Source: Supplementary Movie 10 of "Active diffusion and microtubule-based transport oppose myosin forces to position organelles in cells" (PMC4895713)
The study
The authors ask how organelles such as peroxisomes are moved and positioned in cells, and what the cytoskeleton and cellular energy contribute. Most of the work is in hyphae of the fungus Ustilago maydis; part of it is in mammalian COS-7 cells.

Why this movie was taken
It belongs to the mammalian part, which looks at short-range peroxisome motion under inhibitors. The living COS-7 cells stably express GFP-SKL, a fluorescent peroxisome marker. The image appears contrast-inverted, so peroxisomes are dark on a light background. Four panels, left to right, as labelled: DMSO (solvent control); nocodazole (depolymerises microtubules); nocodazole plus latrunculin A (microtubules and F-actin both depolymerised); CCCP (impairs respiration and so lowers ATP). The paper gives 30 min of treatment for the cytoskeletal drugs in the matching figure. Widefield fluorescence at 37 °C, 100 frames about 150 ms apart; the printed clock runs from 0 to 14.867, taken as seconds. Scale bar labelled 3, presumably µm.

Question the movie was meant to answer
How do peroxisomes move over short distances in COS-7 cells, and does this differ between the four treatments?

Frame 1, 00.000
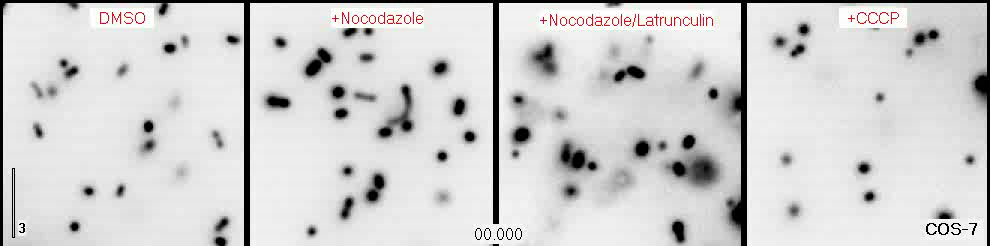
Peroxisomes are single-membrane organelles that break down fatty acids and detoxify hydrogen peroxide, and each dark body here is one, or a tight group, filled with GFP-SKL. The SKL tail is a peroxisomal targeting signal, recognised by the receptor PEX5, so the marker reports the matrix inside the organelle. In mammalian cells generally, a minority of peroxisomes make long runs along microtubules, driven by kinesin and dynein, while most jitter locally. That jitter could come from thermal diffusion, from tethering to the cytoskeleton or other organelles, or from ATP-driven activity agitating the cytoplasm. The drugs separate these: nocodazole removes microtubule tracks, latrunculin A also removes F-actin, and CCCP lowers the energy supply to all active processes.

At clock zero, peroxisomes lie scattered in all four cells, mostly as spots or short rods a few tenths of a micrometre wide, close to the optical limit. The nocodazole cell also holds a long, curved tubular peroxisome, possibly elongating before division, and several close pairs. With both cytoskeletal drugs, some peroxisomes look grouped, and the larger hazy bodies are probably out of focus. The CCCP field has fewer, mostly round ones. These are different cells, so such contrasts need not be drug effects, and one frame says nothing yet about mobility.

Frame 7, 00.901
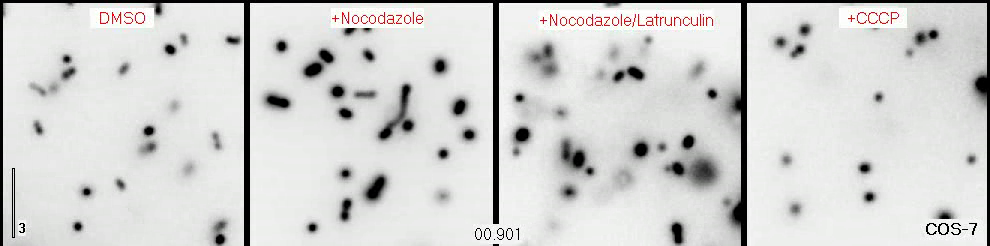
Within the first 0.9 s, peroxisomes jitter locally and none makes a directed run, so this interval samples the short-range motion. In the control cell, several shift by roughly 0.1-0.3 µm in differing directions, which argues against drift of the whole cell.

The motion persists in nocodazole: peroxisomes shift and rotate, and the long tubule loses much of its bend, showing that it is flexible and being pushed or pulled. If the drug worked fully, intact microtubules are not required. One close pair there now looks like a single elongated body. The two have probably come together below the resolution limit, since mature mammalian peroxisomes are not generally thought to fuse.

With both cytoskeletal drugs, a small peroxisome edges away from its larger neighbour, but most barely shift, and the fading upper group probably reflects movement in depth. In CCCP, peroxisomes nearly hold position, consistent with energy-dependent agitation, though firmer tethering or a stiffer cytoplasm could also restrain them, and few are sampled.

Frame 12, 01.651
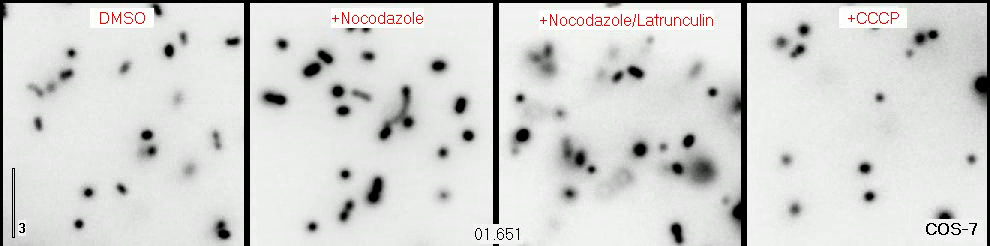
Peroxisomes in the control cell keep jittering without any sustained run. One close pair spreads to roughly 0.9 µm apart, while the dimmer member of another pair sharpens, probably by moving into focus, so the motion is three-dimensional. Neighbours only a few tenths of a micrometre apart move differently, which points to local forces or tethers rather than bulk flow.

With nocodazole, a short rod swings from nearly horizontal to tilted and a close pair reorients. The long tubule bends again after straightening, so its shape change is reversible flexing rather than progressive remodelling. Drug-resistant microtubules, F-actin or other active agitation could drive this.

With both drugs, the larger peroxisomes stay nearly fixed. The small one that had edged away from its neighbour stays sharp, while a different small one, next to another large peroxisome, fades, probably leaving focus rather than losing its matrix protein. In CCCP, peroxisomes again hardly move. Quieter motion in both panels fits a combined need for actin and ATP, but organelle size and cell-to-cell differences remain uncontrolled.

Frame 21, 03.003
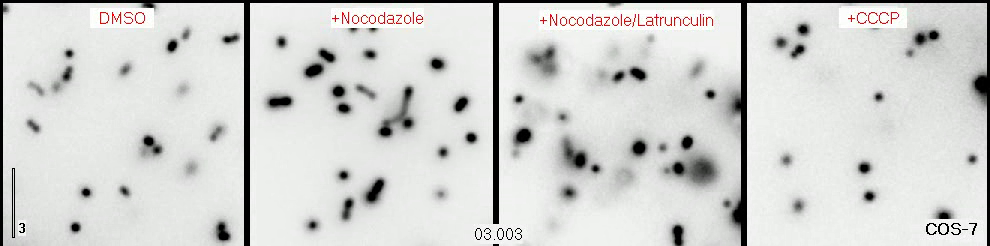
Peroxisomes in the control and nocodazole cells now mainly turn in place. In the control, a two-lobed body keeps its lobe spacing while swinging from nearly upright to about 45°, mostly within half a second, so it is probably one constricted peroxisome or a firmly attached pair. A short rod elsewhere also tilts, and a central pair pivots and closes from roughly 0.7 to 0.5 µm. Uneven pushes, a tether at one end or thermal rotation could all produce this turning without a run.

With nocodazole, a stout rod turns more gradually through a shallow angle, and other rods reorient while the long tubule flexes again. Microtubule tracks therefore seem unnecessary for this motion, provided the drug worked.

With both drugs, even elongated peroxisomes largely keep their orientation, with only small shifts, so roundness alone does not explain the quiet. In CCCP, positions again barely change, but mostly round peroxisomes would hide rotation.

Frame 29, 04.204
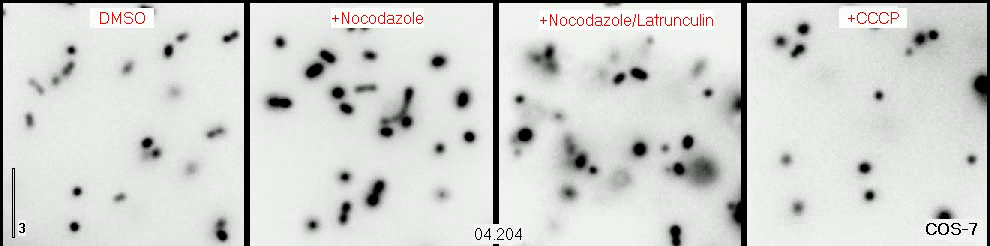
Peroxisomes in the control cell keep turning, and the two-lobed body tilted at about 45° carries on round to nearly horizontal, its lobe spacing kept. That strengthens the case for one constricted organelle or a firmly joined pair. A round peroxisome moves about 0.4 µm, mostly in the last half-second, and a rod elsewhere turns upright and then sets off along its own length, covering about 0.35 µm in the last 0.45 s (about 0.8 µm/s). Such brief steps could be short motor pulls, pushes from moving cytoplasm or thermal excursions.

With nocodazole, a slender rod flips from tilted to nearly horizontal, back, and horizontal again within 1.2 s. This rocking about a nearly fixed centre suits fluctuating forces, perhaps with a loose tether, better than steady transport.

With both cytoskeletal drugs, the larger peroxisomes stay almost fixed, but one small one fades by 3.45 s and then largely recovers. It probably moved in depth and returned, so motion is reduced rather than abolished, and small size may favour what remains. In CCCP, peroxisomes again hardly move.

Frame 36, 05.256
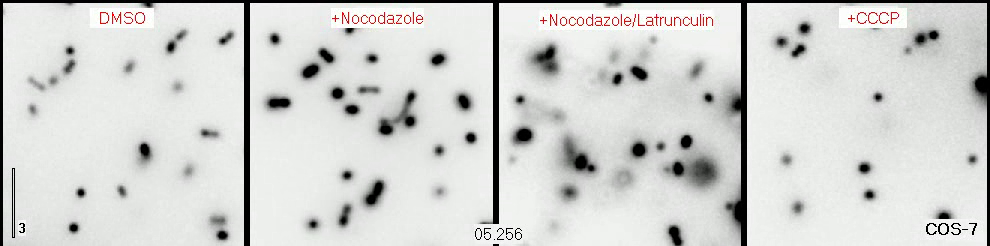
One control peroxisome makes a directed move while the others jitter. The rod at the left that had just set off carries on the same way, nearly 0.4 µm more by 4.65 s, for about 0.7 µm in 0.9 s along an almost straight path. It then slows and shortens in outline, perhaps turning out of plane. Such persistence suits a motor pull or a hitched ride better than free diffusion. The central pair, about 0.6 µm apart, closes by 4.8 s until the two overlap, with a third, out-of-focus body still beneath them; overlap is no evidence of fusion. The pair near the lower right edge comes apart enough to resolve a rod lying across a round neighbour, and a low rod swings its tilt to the opposite side.

With nocodazole, the slender rod that had been rocking now stays nearly horizontal, while neighbours mostly shift only 0.1-0.2 µm. Agitation there is therefore intermittent, even within one organelle.

With both cytoskeletal drugs, elongated peroxisomes tilt slightly and partly return, and one faint small one drifts about 0.4 µm from its large neighbour. In CCCP, peroxisomes scarcely move. Thermal motion alone evidently produces little displacement there on this timescale, unless tethers or a stiffer cytoplasm suppress it.

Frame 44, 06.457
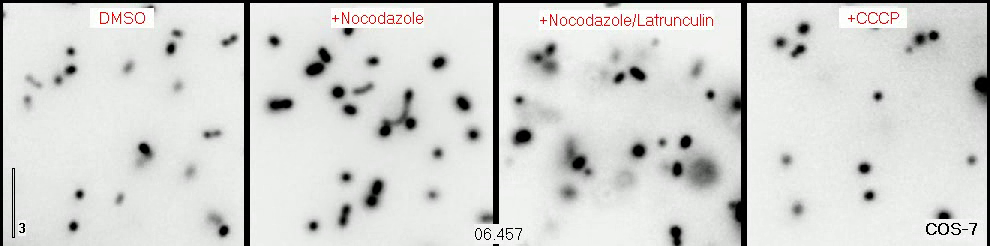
Two peroxisomes in the nocodazole cell that had looked like one elongated body since the first second become resolvable again at about 6.3 s, so they had overlapped or touched without fusing. The slender rod resumes rocking, so its quiet spell was only a pause. The long tubule bends more sharply near its middle, and a stout rod moves about 0.2 µm until it seems to touch its neighbour. Contact is thus reached and loosened without a long run and, if the drug worked, without microtubules.

In the control, the peroxisome that had made a directed move keeps going the same way, about 0.5 µm more but at only 0.4 µm/s. A short rod swings to the opposite tilt early and shifts about 0.3 µm, and the rod and round peroxisome near the lower right edge close up again. The two-lobed body rocks slightly and returns to near-horizontal.

With both cytoskeletal drugs, peroxisomes mostly hold their lateral positions. The small one beside its larger neighbour dims, a hazy one fades and a grouped one sharpens. Slight focus wobble could explain such changes, so fading there need not mean that a peroxisome moved in depth. In CCCP, even close neighbours keep their spacing, consistent with energy-dependent agitation.

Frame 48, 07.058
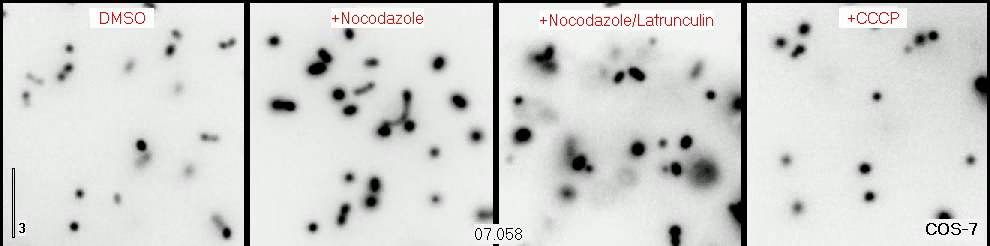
Peroxisomes in the control and nocodazole cells keep wandering locally, and contacts between them form and loosen within about half a second. In the control, one upper pair closes from roughly 0.7 to 0.5 µm, while the bright central body moves slightly and rounds up as two blurred bodies become distinct beside it. One of these is probably the partner that had overlapped it, now out of focus, so stacking or loose contact still suits better than fusion.

With nocodazole, the slender rod levels out, bowing briefly at about 6.9 s, and tilts back again, so it is flexible rather than stiff. The lower pair that had just become resolvable widens by about 0.1 µm and now stays clearly two. Neighbours move in different directions, so local forces still suit better than bulk flow.

With both cytoskeletal drugs, the small peroxisome beside its larger neighbour reappears at almost its former position, so it had left focus, not lost its GFP-SKL. A large hazy body darkens at the same time, so a focus shift may contribute. Lateral positions barely change there or in CCCP, keeping the contrast between panels consistent.

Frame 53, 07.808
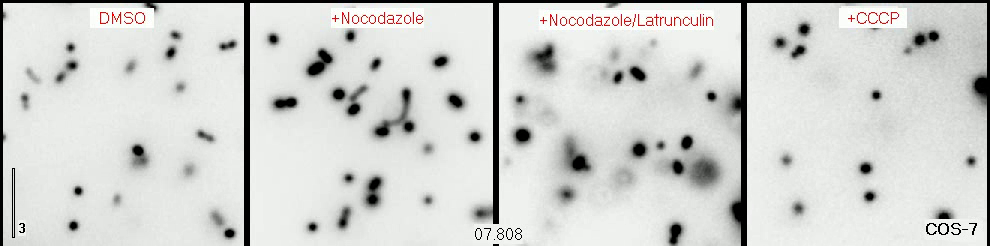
Peroxisomes without working microtubules still turn freely, and neighbours do so on different schedules. In nocodazole, a short rod rotates steadily from nearly horizontal to steeply tilted, roughly 60° in 0.75 s, while the slender rod below it steepens for about 0.45 s and then partly swings back. Such unmatched rotations point to local pushes or tethers rather than the cell turning as a whole, though slender rods also feel thermal rotation most. The stout rod at the left now shows a clear waist, so it may be a constricted peroxisome or two in contact.

In the control, the upper pair that had just closed reopens from about 0.5 to nearly 0.8 µm, so that approach was transient. The two-lobed body tilts again with its lobe spacing kept.

With both cytoskeletal drugs, peroxisomes shift by only about 0.1 µm, and the small one beside its larger neighbour becomes fainter again. In CCCP, spacing remains nearly fixed, still consistent with energy-dependent agitation.

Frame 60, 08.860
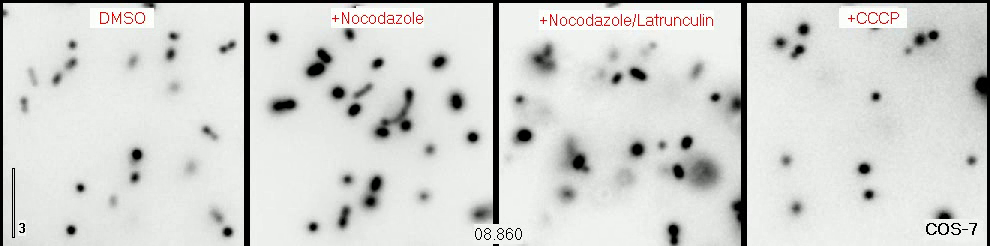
A dim control peroxisome now parts abruptly from the bright central one, probably the partner that had overlapped it since about 4.8 s. A blurred body stays tucked beside the bright one until about 8.56 s, then a sharper one stands clear, roughly 0.9 µm away within 0.3 s. If it is the same organelle, the two had met or stacked without fusing; but the partner had been out of focus, and another blurred body remains beside the bright one, so its identity is not certain. So abrupt a separation suggests release of a contact, a brief motor pull or a shove from moving cytoplasm; a thermal excursion or arrival from another depth is also possible. The upper pair widens to about 1.0 µm, and the two-lobed body steepens back toward 45°.

With nocodazole, the slender rod steepens until about 8.4 s and then swings back to a shallow tilt, an oval neighbour at the right turns more upright, and the tubule's sharp bend opens into a gentler curve. The stout rod's waist is less distinct, so that feature cannot be taken as progress toward division.

With both cytoskeletal drugs, elongated peroxisomes tilt only slightly, and in CCCP spacing barely changes.

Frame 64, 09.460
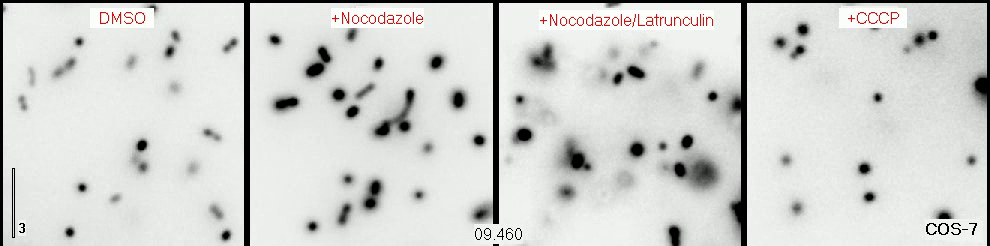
Two control peroxisomes that had just parted now travel together, so a local force can act on neighbours jointly as well as singly. They shift about 0.5 µm in the same direction over 0.6 s, keeping roughly 1 µm between them. Most others shift only about 0.1 µm, although two in the upper left group move about 0.3 µm. A shared tether, an organelle dragging both or a small patch of moving cytoplasm could explain the joint travel; a short motor pull is also possible. The trailing peroxisome fades as it comes alongside the blurred third body that had lain beside its partner, probably because of movement in depth. Elsewhere, the two-lobed body swings back to a shallower tilt.

With nocodazole, the tubule's lower end swings down and overlaps an oval neighbour, probably contact or stacking, while two peroxisomes to the right shift about 0.2-0.3 µm in different directions. The slender rod is briefly quiet.

With both cytoskeletal drugs, peroxisomes shift by only about 0.1 µm, and in CCCP they mostly move even less, so neither cell shows comparable excursions.

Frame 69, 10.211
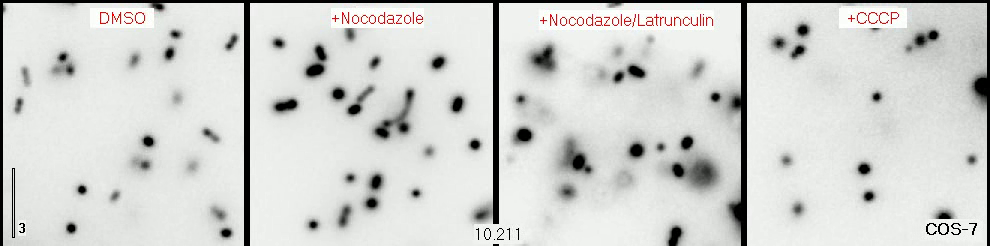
A peroxisome in the control cell makes one of the largest displacements so far, travelling about 1 µm in a consistent direction over roughly 0.6 s and ending beside a two-lobed pair, which meanwhile turns toward horizontal. Its direction and its average speed of about 1.6 µm/s would fit a brief kinesin or dynein pull along a microtubule, although shoving by another organelle or moving cytoplasm could do the same. A blurred peroxisome elsewhere begins to move too, about 0.5 µm in one direction. Another control peroxisome shifts about 0.3 µm away from its dimmer neighbours, and a two-lobed body at the left swings through vertical.

With nocodazole, the tubule's lower end and the body it had overlapped become resolvable again as that body turns, which supports contact or stacking without fusion. An oval peroxisome leans the opposite way, a lower pair draws about 0.2 µm further apart, and the slender rod steepens until its end nearly touches a round neighbour. Turning and contact changes thus continue without an excursion of comparable length.

With both cytoskeletal drugs, the sharp peroxisomes shift within about 0.2 µm. In CCCP, peroxisomes hold position.

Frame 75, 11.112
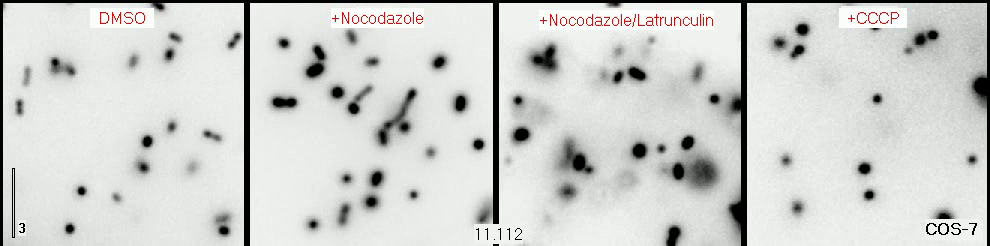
Another control peroxisome makes a run-like excursion, speeding up in the direction it had just begun to move. It travels about 1.2 µm toward the central peroxisomes, nearly all of it over 0.75 s and in successive same-way steps. It sharpens as it goes, so it also moves into focus. At about 1.6 µm/s on average, and 2 µm/s at its fastest, this persistent path looks more like a motor pulling along a microtubule than free diffusion, though hitching onto another moving organelle remains possible. Nearby, two dim peroxisomes close into one sharper body, probably by overlap, and a two-lobed body turns toward horizontal.

With nocodazole, no comparable run occurs, but the tubule's curved lower part straightens and the body beside it turns from nearly horizontal to upright. The stout rod's waist is sharp again as it levels, so its visibility probably depends on orientation or focus. Flexing and rotation thus persist where runs have not been seen.

With both cytoskeletal drugs, an oval peroxisome tilts slightly toward vertical while its position barely shifts; in CCCP, peroxisomes hold position.

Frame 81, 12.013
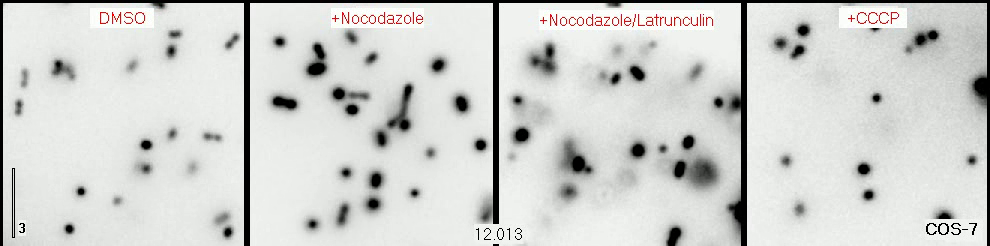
Peroxisomes in the nocodazole cell provide most of the motion now. The slender rod swings from about 45° to just past horizontal, slowly at first and then faster after about 11.4 s. Its inner end leaves one round neighbour and comes to lie beside another, so pivoting alone can exchange contacts without a run. The tubule's upper arm becomes more upright as its lower bend sharpens; its lower tip parts from the two-lobed body and its shaft closes on a round peroxisome, again contact without evident fusion. An oval peroxisome leans one way and then the other within about 0.45 s, suggesting fluctuating rather than steady forces.

The control peroxisome that had just run goes on about 0.4 µm in the same direction and stops by about 11.7 s. Otherwise control peroxisomes show no new run, only turning and shifts of about 0.1-0.2 µm, so long excursions there are sporadic and short intervals can miss the difference from nocodazole.

With both cytoskeletal drugs, one peroxisome shifts about 0.25 µm toward a neighbour and a few tilt, so some mobility remains. In CCCP, peroxisomes stay almost still.

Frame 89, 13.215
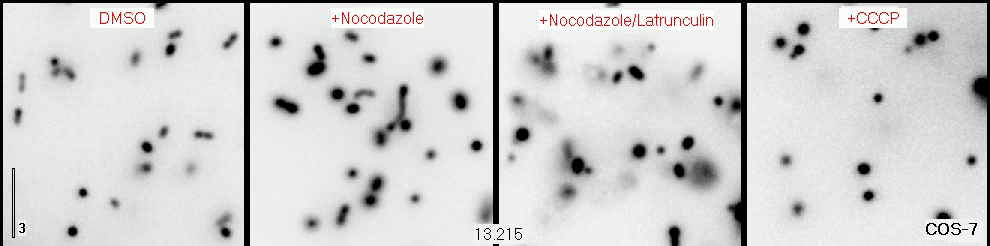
Peroxisomes in the nocodazole cell bend as well as turn. The slender one that mostly rocks as a straight rod, and had bowed only slightly before, arches strongly over about half a second until one end hooks toward a round neighbour. So it is a thin flexible tubule. Uneven forces along its length, or a pull at one end, would bend it; thermal bending may contribute. Below, an oval peroxisome tilts and closes on a round one from roughly 1.2 to 0.8 µm, and the long tubule's tip nears the two-lobed body again, so contacts there remain reversible.

Control peroxisomes make no run. Two neighbours right of centre each shift about 0.4 µm in the same direction while a dim one just below barely moves, again suggesting a locally shared force.

With both cytoskeletal drugs, peroxisomes mainly tilt slightly or change focus. In CCCP, shifts stay below about 0.1 µm, still consistent with energy-dependent agitation.

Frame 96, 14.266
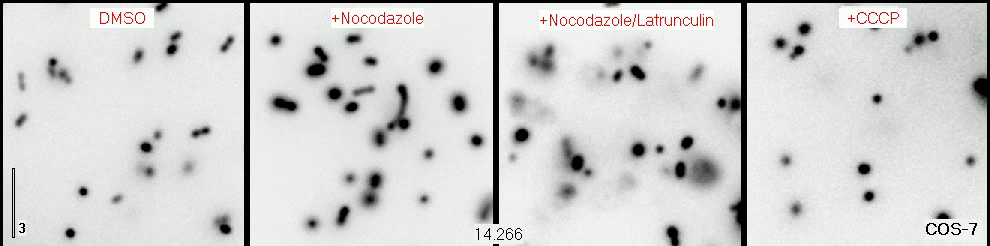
Peroxisomes in the nocodazole cell flex reversibly. The slender tubule that had arched straightens within about 0.3 s, then rocks through horizontal as a nearly straight body. This looks like elastic recovery after a force lets go, though thermal bending could also reverse. The long tubule does the opposite: its straight shaft bows sideways from about 13.8 s. Its lower part still runs past the round neighbour to a small tip beyond, which hardly moves, as if the shaft were pushed while that end was held. With microtubules presumably gone, actin-based or other active agitation may supply the force.

In the control, a peroxisome moves about 0.3 µm toward the central body, sharpening and then dimming, and two two-lobed bodies tilt without a run.

With both cytoskeletal drugs, one peroxisome closes about 0.2 µm on its neighbour and an oval one turns more upright, so motion is damped rather than abolished. CCCP peroxisomes stay almost still. The contrast still fits actin- and ATP-dependent agitation, but one cell per condition cannot exclude cell-to-cell differences.

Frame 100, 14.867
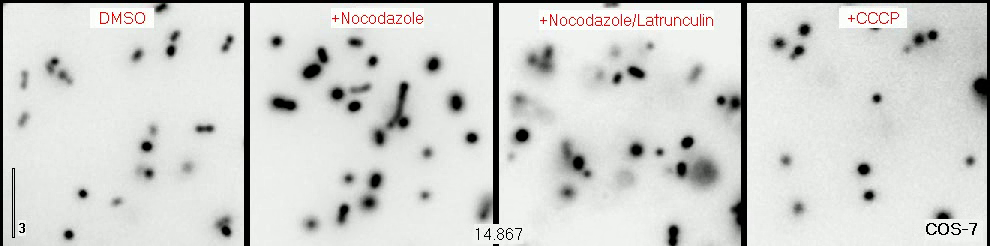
Peroxisomes without working microtubules keep flexing to the end. In nocodazole, the long tubule that had bowed sideways straightens over about 0.3 s, so the bow was reversible. Two peroxisomes at the right shift about 0.1-0.2 µm the same way while others nearby do not, hinting at a locally shared push, though chance could align so few small steps.

In the control, the two-lobed body right of centre turns to horizontal with its spacing kept, and a dimming peroxisome beside the central body moves about 0.3 µm around it, without a run. With both drugs, and in CCCP, positions barely change.

Across the movie, peroxisomes typically move about 0.16 µm in a second in the control, 0.13 in nocodazole, 0.09 with latrunculin added and 0.04 in CCCP. Local motion thus outlasts nocodazole, somewhat reduced, and is damped further by adding latrunculin and most by CCCP, fitting actin- and ATP-dependent agitation. Sporadic run-like excursions appeared only in the control. One cell per condition, unmeasured drug efficacy and CCCP's other effects limit that reading.

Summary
Peroxisomes in these COS-7 cells are agitated locally by their surroundings, and occasional longer excursions are superimposed in the control. Control peroxisomes jitter, turn and meet from the first second. The clearest runs are about 1 µm near 10 s and 1.2 µm near 11 s, each at about 1.6 µm/s. A slower one covers about 0.7 µm at 3.8-4.7 s and goes on to 1.4 µm by 7 s, and one member of a pair travels 0.7 µm near 9 s. These are probably motor pulls on microtubules or hitched rides, though no tracks are labelled.

With nocodazole, no comparable run occurs, but peroxisomes still rock, swap neighbours and flex: the slender tubule arches by 13.2 s and straightens by 13.5 s, and the long one bows and recovers by 14.9 s. Two that looked like one body from 0.5 s are resolved again from 6.3 s, so they had met without fusing. With latrunculin added, most peroxisomes shift only about 0.1 µm within any interval, with slight tilting. In CCCP they nearly hold their starting positions for 15 s. The likely system is an energy-driven cytoplasm, with actin contributing, that stirs organelles even where microtubules should be absent.

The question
The movie answers partly. Short-range motion consists of irregular steps of about 0.1-0.4 µm, rotation and flexing, and it differs between the treatments. Typical displacement over 1 s is 0.16 µm in DMSO, 0.13 in nocodazole, 0.09 in nocodazole plus latrunculin and 0.04 in CCCP; over 3 s it is 0.27, 0.20, 0.11 and 0.04 µm. DMSO and nocodazole are nearly equal over 0.15 s and diverge later. This suggests that microtubules are dispensable for much of the jitter but help peroxisomes travel further, whereas F-actin and ATP support the jitter itself. CCCP also stops the random motion of peroxisomes in Ustilago (PMC5176036). The mechanism remains open: there is one cell per condition, no latrunculin-only panel and no check of drug action. CCCP also disturbs pH and could stiffen the cytoplasm, and organelle shapes differ between panels.

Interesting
First, nocodazole-treated tubular peroxisomes bend and recover within about 0.3-0.5 s (13.2-14.9 s). They may report local forces as elastic filaments. The flexing is clear, but an active origin is only moderately likely because thermal bending could contribute. Measure curvature fluctuations in many tubules, with latrunculin alone, myosin inhibition and ATP depletion.

Second, neighbouring control peroxisomes sometimes shift together (about 9 s). Across the control movie, steps over 0.6 s are weakly correlated between neighbours about 1 µm apart (about 0.2) and uncorrelated beyond about 2.5 µm; in the other cells any such link is too weak to establish. They may share an ER tether or a patch of moving cytoplasm. Confidence is low, given only seven such pairs. Correlate motion against separation with ER and actin labelled, and deplete the ER tether ACBD5, whose loss increases peroxisome movement in human fibroblasts (PMC5294785).

Third, CCCP peroxisomes are quieter than those lacking both filament systems. Energy-dependent agitation beyond actin and microtubules is possible, as is a stiffer cytoplasm; confidence in the cause is low. Track size-matched peroxisomes and inert particles in many cells, using ATP depletion that controls pH, with and without both cytoskeletal drugs.

